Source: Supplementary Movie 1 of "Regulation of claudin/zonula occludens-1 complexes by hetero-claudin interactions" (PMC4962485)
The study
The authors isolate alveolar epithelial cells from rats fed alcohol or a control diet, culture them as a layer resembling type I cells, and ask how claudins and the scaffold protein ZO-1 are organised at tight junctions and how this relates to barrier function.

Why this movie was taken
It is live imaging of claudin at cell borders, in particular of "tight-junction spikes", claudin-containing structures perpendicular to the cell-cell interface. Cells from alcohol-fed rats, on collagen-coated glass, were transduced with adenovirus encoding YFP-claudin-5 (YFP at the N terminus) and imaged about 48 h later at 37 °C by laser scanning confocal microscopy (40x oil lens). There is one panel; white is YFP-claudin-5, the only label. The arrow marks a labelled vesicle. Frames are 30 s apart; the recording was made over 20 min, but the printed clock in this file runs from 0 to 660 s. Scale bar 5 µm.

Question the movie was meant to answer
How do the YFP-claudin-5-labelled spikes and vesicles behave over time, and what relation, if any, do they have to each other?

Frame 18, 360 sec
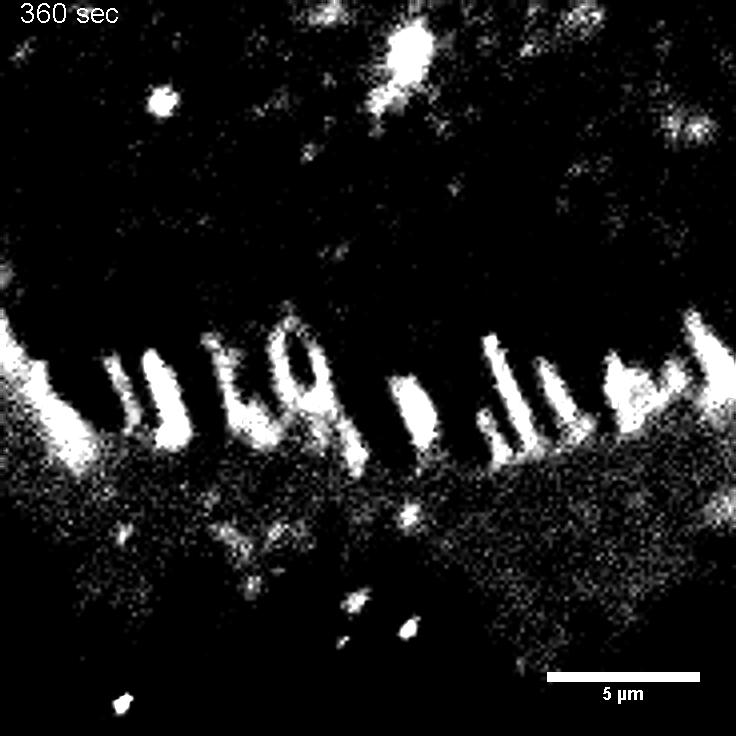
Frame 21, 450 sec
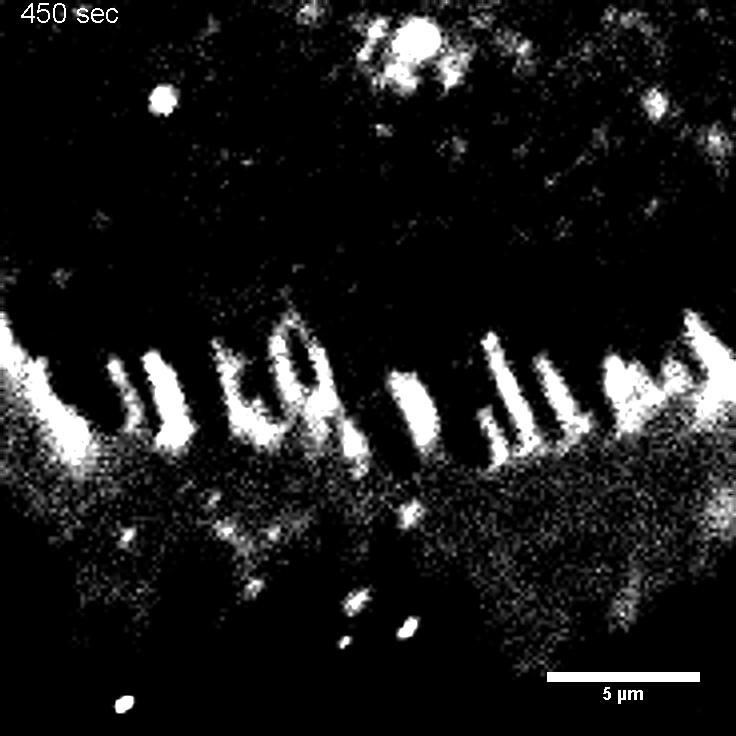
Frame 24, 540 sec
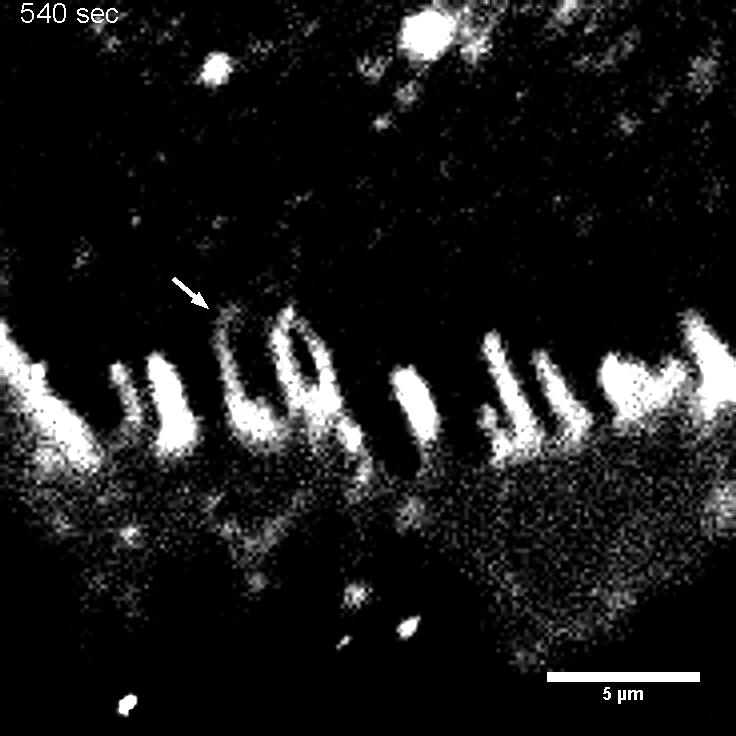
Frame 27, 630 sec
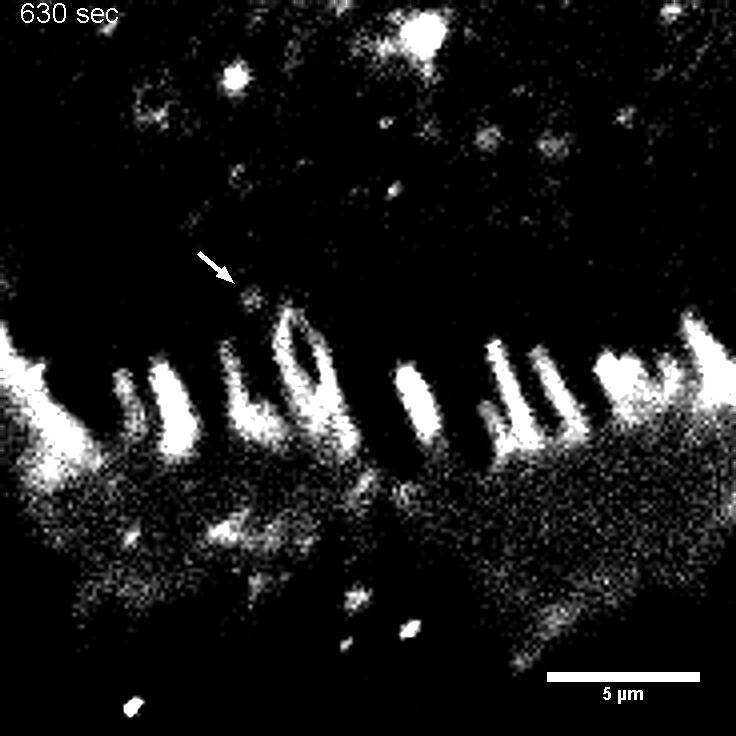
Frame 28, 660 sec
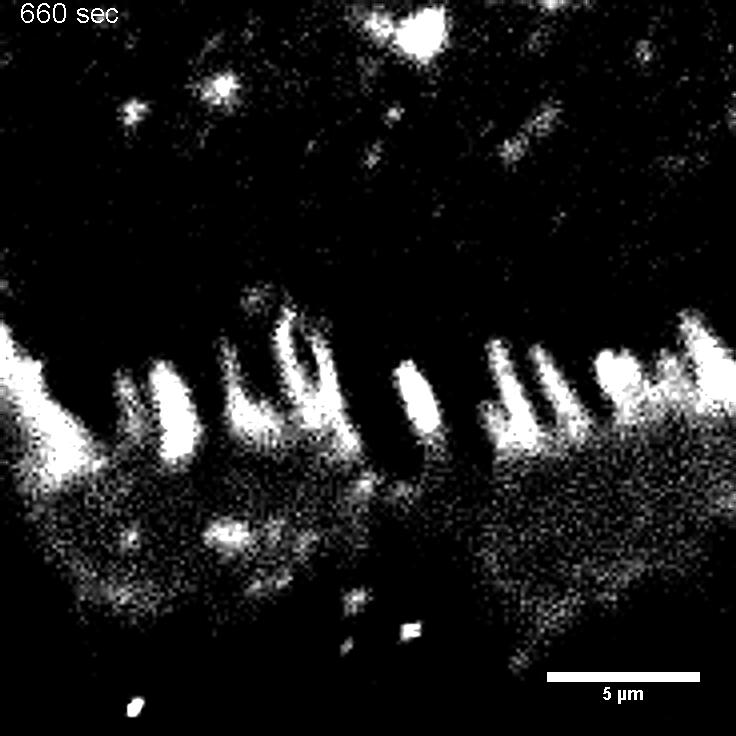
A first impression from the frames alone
A junctional spike swells, stretches into a thin stalk and breaks, leaving a claudin-5 vesicle and a shorter spike. Seen: the tip is bulbous at 480-510 s, drawn into a dimmer hooked stalk at 540 s, still continuous at 570 s, and separated from a roundish body by a gap at 600 s; the body is displaced at 630 s. Known: claudins can be endocytosed from junctions. Inference: a tubule pulled from the spike tip undergoes scission, so a spike is a vesicle source and not only a static junctional fold. The swell, stretch, break and shortening occur in a sensible order on one spike while neighbours stay sharp at 600 s. It is one event, sampled every 30 s in one plane.

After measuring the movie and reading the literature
Claudin-5 spike tip stretches and releases a body
One of nine finger-like claudin-5 structures at a lung-cell border briefly extends a thin stalk and then shows a separate fluorescent body beyond its tip; the authors marked this very event with arrows, printed it in Figure 3b and called it vesicle budding.

Alveolar cells from alcohol-fed rats carry claudin-rich 'spikes' at right angles to the cell border. The first reader saw one swell, draw out a stalk, break, and leave a vesicle and a shorter spike. Whether membrane was really cut cannot be tested here: there is no z-stack, no membrane or scission label, and the display is clipped.

The core sequence is in the pixels, on 1 of 9 measured spikes. Its tip stays at one level for 510 s, jumps out by about 0.8 um at 540-570 s while still joined to the spike, then falls back at 600 s, leaving a separate body across a dark gap. The body shifts about 0.6 um by 630 s and is still there at 660 s. No other spike makes a jump sustained over two frames.

Other parts are weaker. The tip was already broad at 420 s, so swelling is not a distinct step. Shortening is about 0.3 um against the preceding frame but slight against its earlier length, and neighbouring spikes recede further without breaking. Its width mostly returns to the starting range; it is only somewhat dimmer.

Three measurements go against a simple release. Faint bodies lay above the tip at 480 and 510 s. The field takes a small uneven step exactly when the stalk appears, with neighbours brightening and a lower punctum fading. And a spot as bright as the body occurs once elsewhere in the band, although 0 of 92 control tiles matched it. A visiting vesicle (0.25) or a local tilt of the section (0.15) therefore remain possible. That other tips barely moved argues against a whole-field focus effect. I favour budding from this tip at 0.55; pulling, scission and endocytic direction are inferred.

The claudin-18 movie has one comparable but equally ambiguous event, since a faint spot already sat where the released spot was later seen. Three slender spikes tracked there show none.

The finding is not new. The authors' arrows follow this very body. Fig. 3b prints the spike from 510 to 630 s, stalk and gap included, and text and legend call it budding from a spike. Fig. 2g,h and Supplementary Fig. 3 give only static support. That spikes are vesicle sources is the paper's own claim. What is left is the stalk stage in words, the count, and the caveats. The nearest separate work opened, cross-over endocytosis of claudin-5 in MDCK cells, found no need for dynamin, a warning against assuming a dynamin-driven cut here.

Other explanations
Visiting vesicle that touches or transiently fuses with the tip and leaves, about 0.25. For: faint bodies at 480 s and 510 s, then the hooked end at 540 s and the departing body form a possible track; a vesicle reached the neighbouring loop in frames 6-12. Against: aperture sums 1.5 and 1.4e4 before against 2.7-3.9e4 after; a 38 px jump between 480 and 510 s; a stalk, not only a spot, appears.

Local tilt or plane change bringing a stalk in and out of section, about 0.15. For: the frame 23-24 step, fading of one lower punctum, uneven shifts, brighter neighbours. Against: other spikes extend 5 px or less at frame 24 apart from the loop's 6 px; the step persists while the stalk goes; the body moves sideways. It cannot be excluded without a z-stack.

Noise or encoding artefact, at most 0.05: the feature is present in five consecutive frames and 0 of 92 control tiles matched the body.

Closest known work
Nearest: PMC4962485 (opened), the source paper: same movie, same event, same conclusion. Left as new: only a description of the stalk stage, the count (1 of 9 spikes) and the caveats.
PMC5557494 (opened in passages): claudin-5 taken into neighbouring MDCK cells in large double-membrane vesicles, dependent on clathrin and caveolin but not dynamin; same protein and removal from contacts, different cells, no spike or stalk in the passages found.
PMC3291620 (not opened, abstract opening only): continuous endocytosis and recycling of claudins in MDCK cells.
PMC3753550 (not opened, abstract opening only): tubular endocytosis in a fly epithelium; similar shape, not junction spikes.

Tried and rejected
Signal budget: spike loss of about 12e4 between frames 23 and 26 exceeds the body's 2.7-3.9e4, but clipping and the plane step make it uninterpretable. My first tip detector gave y=291 in frames 24-25 because it caught the authors' arrow; arrows were masked afterwards. Peaks of 117-152 in a check are arrows or arrow-contaminated. I withdraw my earlier statements that the spike ended thinner than at the start and that so bright a body has no match in the band. A check stopped with an error in its plot only; the tip tracks had printed. The detached-body detector in a check finds the frame 26 body (209 px) but misses it in frames 27-28, where it lies at the window's edge; its hits in frames 6-7 and 12 are contaminated by or may be the arrow, so it was not used as a count. Literature searches found no separate report of stalk-like release from spikes in titles or abstracts.

